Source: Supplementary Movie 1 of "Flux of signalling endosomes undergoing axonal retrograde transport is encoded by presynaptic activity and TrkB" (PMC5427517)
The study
The authors grow rat hippocampal neurons in microfluidic devices that separate nerve terminals from cell bodies, label material taken up at the terminals, film it in the axons, and test how synaptic activity and the neurotrophin receptor TrkB relate to its transport towards the cell body.

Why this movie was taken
It is the resting (low K+, 5.6 mM) condition, to be compared with neurons depolarised by high K+. Fluorescent cholera toxin subunit-B (CTB, magenta; an endocytic and retrograde tracer) was given to the terminal chamber only for 5 min in low K+ buffer, washed off, and the neurons were returned to growth medium for about 2 h before live confocal imaging. The single panel shows a microfluidic axon channel, filmed near the soma chamber; the grey image is probably transmitted light (not stated). The printed clock runs from 0.00 to 94.81 s over 500 frames, about 0.19 s apart. The scale bar length is not given for the movie, and which end faces the cell bodies is not marked.

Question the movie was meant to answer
How do CTB-labelled carriers behave in axons of resting neurons: how many move, in which direction, how fast, and with what pauses?

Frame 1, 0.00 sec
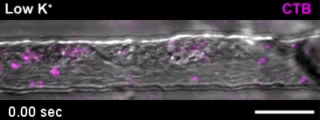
Bundled hippocampal axons run through this channel, visible as fine parallel striations, and carry membrane from distant nerve terminals toward their cell bodies. CTB binds gangliosides, chiefly GM1, on the terminal surface and is internalised with the membrane. From other work, some of it enters endosomes and autophagosomes that cytoplasmic dynein pulls along axonal microtubules, whose plus ends point away from the soma; kinesins can oppose this, giving pauses and reversals. Such carriers can bring activated TrkB to the soma, so their traffic can report on synaptic activity and survival signalling. Here terminals took up CTB at rest, giving the baseline against which depolarisation will be compared.

About two hours after the pulse, axons near the soma chamber already hold discrete CTB puncta. Since only the terminals were exposed, this label most likely arrived by transport along the axons. The carriers are sparse and uneven: a few bright ones lie among the striations, some possibly clusters of several unresolved organelles. Fainter, clumped CTB sits in granular material along one wall, perhaps swollen or degenerating neurites, where label may be stalled. A single frame cannot separate moving from parked carriers, and the somatic direction is unmarked, so net direction must come from the tracks.

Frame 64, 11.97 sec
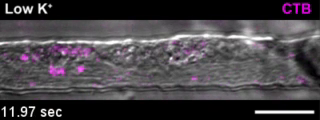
Some axons are carrying CTB organelles actively and in one direction, while other labelled organelles stay put. One large carrier enters from the end opposite the dark curved structure and advances steadily toward that structure for about 6 to 8 s. A brighter neighbour barely moves for 2 to 3 s, then runs the same way. A carrier close to the dark structure also moves toward it before being lost by about 2.5 s. This shared direction is probably retrograde, driven by dynein, since label was given only at terminals; the end beyond the dark structure would then lead to the somata.

The bright cluster among the striations gains CTB around 6 s, as the paused-then-running carrier reaches it and the large one draws alongside. A third, smaller carrier enters at about 6.6 s and joins the cluster by about 10.5 s, just as a separate punctum pulls clear ahead of it. Arrivals and a departure within seconds support several organelles overlapping on adjacent axons, or queueing briefly, over fusion. The isolated mid-channel punctum stays parked, and the granular clumps along the wall largely hold their place, consistent with stalled label. No clear reversals are visible.

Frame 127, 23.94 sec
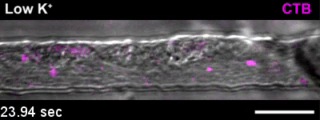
Two CTB carriers leave the bright cluster and run long and fast toward the dark curved structure. A larger leader and a smaller follower separate by 14 s; the follower is probably the organelle that joined the cluster a few seconds before, held up only briefly. The leader holds a nearly constant pace, about a quarter of a scale-bar length per second, without a visible pause or reversal; this fits processive, probably dynein-driven travel. The follower traces almost the same curved route about 2 s behind, so both probably share an axon or tightly bundled neighbours. It then all but stops from about 22.7 s, slipping back very slightly, while the leader continues, so the stop is local to that carrier, perhaps a motor detaching, opposing motors or an obstacle.

A blurred, probably out-of-focus carrier also passes the parked mid-channel punctum around 18 s and moves ahead the same way. The parked punctum stays in place beside all this traffic and only dims somewhat. CTB at the cluster's old site dims and blurs but never quite disappears, and it is compact and brighter again by 23.94 s, fitting an organelle that remained there, perhaps returning to focus.

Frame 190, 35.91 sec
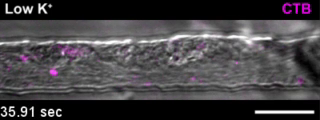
Three CTB carriers now cross the dark structure one after another, and the follower's stop proves temporary. The blurred carrier from 18 s comes into focus over the structure at about 26.5 s and the leader follows by 28 s, so axons probably continue past it. The follower moves again from about 24.3 s, speeds up to roughly a third of a scale-bar length per second and narrows the gap before it too reaches the structure at about 29 s. These local speed changes fit brief changes in motor engagement or passing obstacles, rather than a change affecting the whole axon. Another small carrier comes into view just behind at about 28.9 s and crosses more slowly, at about a fifth, until it is lost near 31.7 s.

A new CTB carrier appears along the opposite wall by 28 s and travels the same way at about a fifth to a quarter, dimming by 32 s, perhaps by leaving focus. A faint one crosses mid-channel, then pauses from about 34 s. No clear reversal occurs.

Meanwhile, the CTB at the former cluster site stays put for all 12 s. The punctum beside the dark structure also remains parked, so moving and stationary organelles coexist at rest, and few bright carriers run at the end.

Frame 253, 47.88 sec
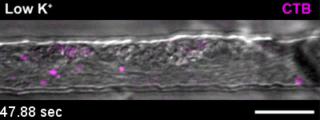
Resting axons keep delivering CTB carriers mostly in the same, probably retrograde, direction, but each moves at its own pace. A large carrier enters along the wall opposite the granular material and barely advances between about 38.5 and 40 s. It then runs at roughly a quarter of a scale-bar length per second and fades, probably by leaving focus. A fainter carrier lingers at nearly the same site until about 46 s, then moves forward, hinting at a shared local obstacle or pause site.

A small carrier advances more slowly and unevenly, about a tenth of a scale-bar length per second, passing the parked bright organelle without stopping. Whatever holds that organelle does not block its neighbour; they may be in adjacent axons.

One faint punctum does the opposite: from about 43 to 44.6 s it travels a quarter of a scale-bar length away from the dark structure, then parks just ahead of the bright organelle. It is probably a kinesin-driven, anterograde run, or a reversal whose start was not seen. A forward-moving carrier meets it there at 44.6 s and continues at about a fifth, so the two probably use separate tracks or axons. The bright organelle and the punctum beside the dark structure stay parked.

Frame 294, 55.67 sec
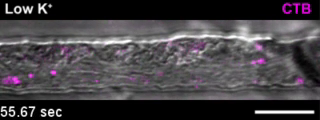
CTB carriers keep running toward the dark structure, and on one route a fast carrier catches and probably overtakes a slower one. The bright carrier from the last note covers about a quarter to a third of a scale-bar length per second, while a blurred leader slows and almost halts. The bright one draws level at about 55 s, and at 55.67 s the brighter punctum lies in front with the fainter one touching behind. This fits independently varying motor engagement on adjacent axons or parallel tracks; an exchange of order argues against fusion.

Another carrier advances steadily at about a fifth of a scale-bar length per second and passes over the dark structure by 53 s, again suggesting that axons continue beyond it. A very faint punctum behind it drifts briefly the other way, too dim to call a reversal.

From 51.7 s a broad CTB group enters from the far end, probably several organelles arriving together, and its front nearly halts after 53 s. A small punctum enters separately at about 53.4 s, passes alongside the held-up group and is well ahead of it by 55.67 s, so the hold-up is not shared by all and probably lies in a particular axon. The bright parked organelle and the one beside the dark structure remain fixed.

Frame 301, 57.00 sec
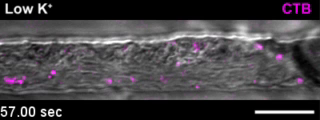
Neighbouring CTB carriers keep stopping and going independently, so their spacing swings within a second. Of the pair near the dark structure, the brighter one, now in front, surges from about 55.9 s at roughly half a scale-bar length per second and briefly opens a gap. It then brakes to about a tenth while the fainter follower closes at about a third, and by 57.00 s the two look like one punctum. Probably the leader's dynein engagement weakened or it met a local obstacle; overlap on adjacent tracks and fusion cannot be separated here.

At the far end, the held-up group stretches into a chain of puncta as its front edges forward, supporting several organelles rather than one. The small carrier that overtook it runs at about a quarter of a scale-bar length per second and reaches the side of the parked bright organelle. Fainter mid-channel carriers also advance, at about a sixth to a third, past a punctum that barely moves. No clear reversal appears.

The focal plane shifts between about 55.3 and 57 s: label in the granular material near one wall drops away while other stationary puncta brighten together, so these changes do not show CTB leaving or arriving, and small carriers become easier to resolve.

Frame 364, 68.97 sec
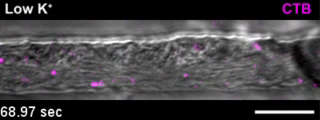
The held-up CTB group at the far end is released almost together. It creeps until about 61 s, then runs for some 4 s at roughly a fifth to a quarter of a scale-bar length per second and slows again, its puncta bunching closer by 68.97 s. Because separate organelles start and slow nearly in step, they probably share one axon and a local hold-up, or are tethered, unlike the independently moving carriers seen earlier.

The small carrier that overtook the group passes the bright parked organelle and reaches mid-channel without an obvious stop. Another pauses for about 1.5 s just short of a parked punctum, then slips past it, so parked organelles need not block their neighbours. The merged-looking pair crosses the dark structure by 58.9 s as one punctum.

The label beside that structure elongates, and a fainter punctum moves ahead around 61 s, perhaps released from it, then parks farther along.

Traffic also runs the other way: from about 67.4 s a faint punctum leaves the dark structure's side and runs about half a scale-bar length toward the far end by 68.97 s, at roughly a third of a scale-bar length per second. Such a fast, directed run is probably kinesin-driven and anterograde. A new bright carrier also enters at the far end at about 68 s.

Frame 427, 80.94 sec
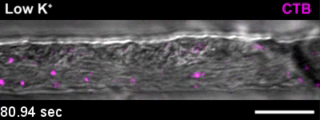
The CTB group keeps travelling as a unit for about 1.7 scale-bar lengths, so its earlier slowing was only temporary. It covers about a fifth of a scale-bar length per second at first, eases, nearly halts for about a second around 75 s, then recovers to about a sixth. It bunches, separates into two clear puncta at 79 s, then closes up again. That favours several organelles sharing an axon, perhaps loosely tethered, over one rigid organelle. The group runs across a parked punctum and leaves it behind, so that punctum probably sits in another axon or on a separate track.

The faint carrier running the other way pauses near 70 s, and a punctum moving away from the dark structure at about a third can then be traced, with gaps, past the group from about 74 to 79 s. It is probably the same carrier, making a long anterograde run in a neighbouring axon or on another track.

A second set of carriers enters from about 74 s and spreads out. Its leader reaches about a quarter to a third of a scale-bar length per second before slowing sharply after 79 s, while the hindmost of the first three barely advances, consistent with independent motor engagement. The carrier that entered at about 68 s advances for some 3 s, then parks for the remaining 10 s.

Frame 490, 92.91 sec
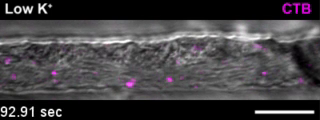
The second set of CTB carriers resumes long, probably retrograde runs, so its earlier stalls were temporary. Its leader recovers to about a fifth to a third of a scale-bar length per second and apparently crosses a parked punctum, which stays behind. A middle carrier nearly halts from about 85 to 87 s and then runs again. The two hindmost start slowly; the last speeds up and meets the one ahead at about 89.7 s, they separate again by 91 s, and overlap once more at 92.91 s. Repeated meeting and parting fits independent motor engagement, not fusion.

The older CTB group slows, speeds up and stretches by 87 s, then crosses the dark structure by about 90 s. A punctum it left behind waits until about 88 s and follows, supporting loosely associated organelles. Another carrier enters at about 86 s but only creeps.

One carrier truly reverses. The punctum parked beyond the dark structure's near edge since about 63 s starts back at 85.9 s, passes the parked punctum beside it and covers nearly half a scale-bar length away from the structure by 88 s. A switch from dynein to kinesin is the likely cause, though no motor is labelled.

The carrier parked at the far end since about 71 s dims and its signal shifts slightly backward after 87 s, while the bright parked organelle stays fixed.

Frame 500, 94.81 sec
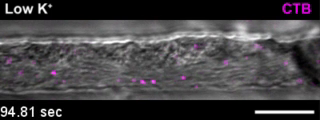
The CTB pair that had bunched at 92.91 s comes apart again while still moving, which argues against fusion: its organelles were overlapping or only loosely attached. A leading punctum pulls clear by about 93.9 s at roughly a fifth of a scale-bar length per second. The brighter one behind lags at about a tenth, then quickens in the last half second. Dim CTB left behind them marks the parked punctum they have just crossed. On so similar a route, this again fits each carrier having its own motor engagement.

The carrier just ahead of them continues at about an eighth of a scale-bar length per second. The one nearing the dark structure accelerates from about 0.14 to at least 0.25. A recent arrival at the far end still creeps, and a faint carrier slips past the bright parked organelle, which does not move.

To the end, then, resting axons carry CTB mainly in one direction, probably retrograde, with variable speeds, temporary pauses and a parked subset; against this stream only a few faint carriers have run the other way, and none is clear in these last two seconds.

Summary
Rat hippocampal axons carry membrane taken up at their terminals toward the cell body. CTB marks that membrane because it binds gangliosides and is internalised. About two hours after a 5 min pulse at rest, the axons already hold scattered CTB organelles (0.00 s). Most moving carriers run along the bundle toward the dark curved structure, probably pulled by dynein, although no motor is labelled. A leader and a follower leave a cluster by 14 s and cross the dark structure by about 29 s, while label at the cluster's site stays parked to the end. Single carriers follow from 28 to 48 s. Two meet at about 55 s, probably change order and cross the structure as one punctum. A group entering at 51.7 s stalls, is released at about 61 s, travels largely together and crosses the structure by about 90 s. A second set, entering from about 74 s, spreads out, and its last two members repeatedly meet and part. A few faint carriers run the other way. Resting transport is thus continuous but intermittent and strongly biased, with moving and parked organelles side by side.

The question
The movie answers this mostly in relative terms. Some 25 to 30 resolvable carriers move toward the dark structure. At least three runs go the opposite way: a short one at 43–44.6 s, a long, fast but faint one from 67.4 s, traced with gaps to about 79 s, and one carrier that reverses at 85.9 s after parking for about 23 s. Calling the main direction retrograde is an inference from terminal-only labelling, since the soma end is unmarked. Running carriers mostly cover 0.1 to 0.35 scale-bar lengths per second, briefly about 0.5; without the bar's length, absolute speeds are unavailable. Pauses last from about 1 s to more than 20 s, and a few organelles stay parked. The best evidence is at 12–30, 43–45, 51.7–81 and 85–94.81 s. Counts are limited by clusters and by a focus shift at 55.3–57 s, after which small carriers are easier to see, so early and late counts are not comparable. The effect of activity needs the high K+ movie.

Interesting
Some organelles travel as a cohort, starting and slowing nearly in step (about 61–81 s), whereas the set behind them spreads out. They may be tethered or share one axon's obstacles. I am moderately sure of the coordination, but not of its cause. Sparse axon labelling with super-resolution tracking would separate these options.

A minority of CTB carriers runs away from the dark structure, and one turns round after a long stop. In other work, vesicles carrying opposing motors run, pause and reverse [PMC10662051]. Label could also be returning outward after reaching the somata, which I am only guessing. I am confident of the movement, less so of its meaning. Marking the soma end and tracking kinesin and dynein would help.

One bright organelle stays parked where the early cluster released its carriers, while others pass it (35.91, 55.67, 80.94, 94.81 s). It could be a degradative organelle, an anchored endosome or label in a swelling. I am confident that it stays, but unsure of its identity. LAMP1, LC3 and microtubule markers with longer imaging would help.

Label in the granular material near one wall declines slowly and then drops abruptly at 55.3–57 s. The drop coincides with the focus shift, so it is not evidence of clearance; the earlier decline may be bleaching or drift.

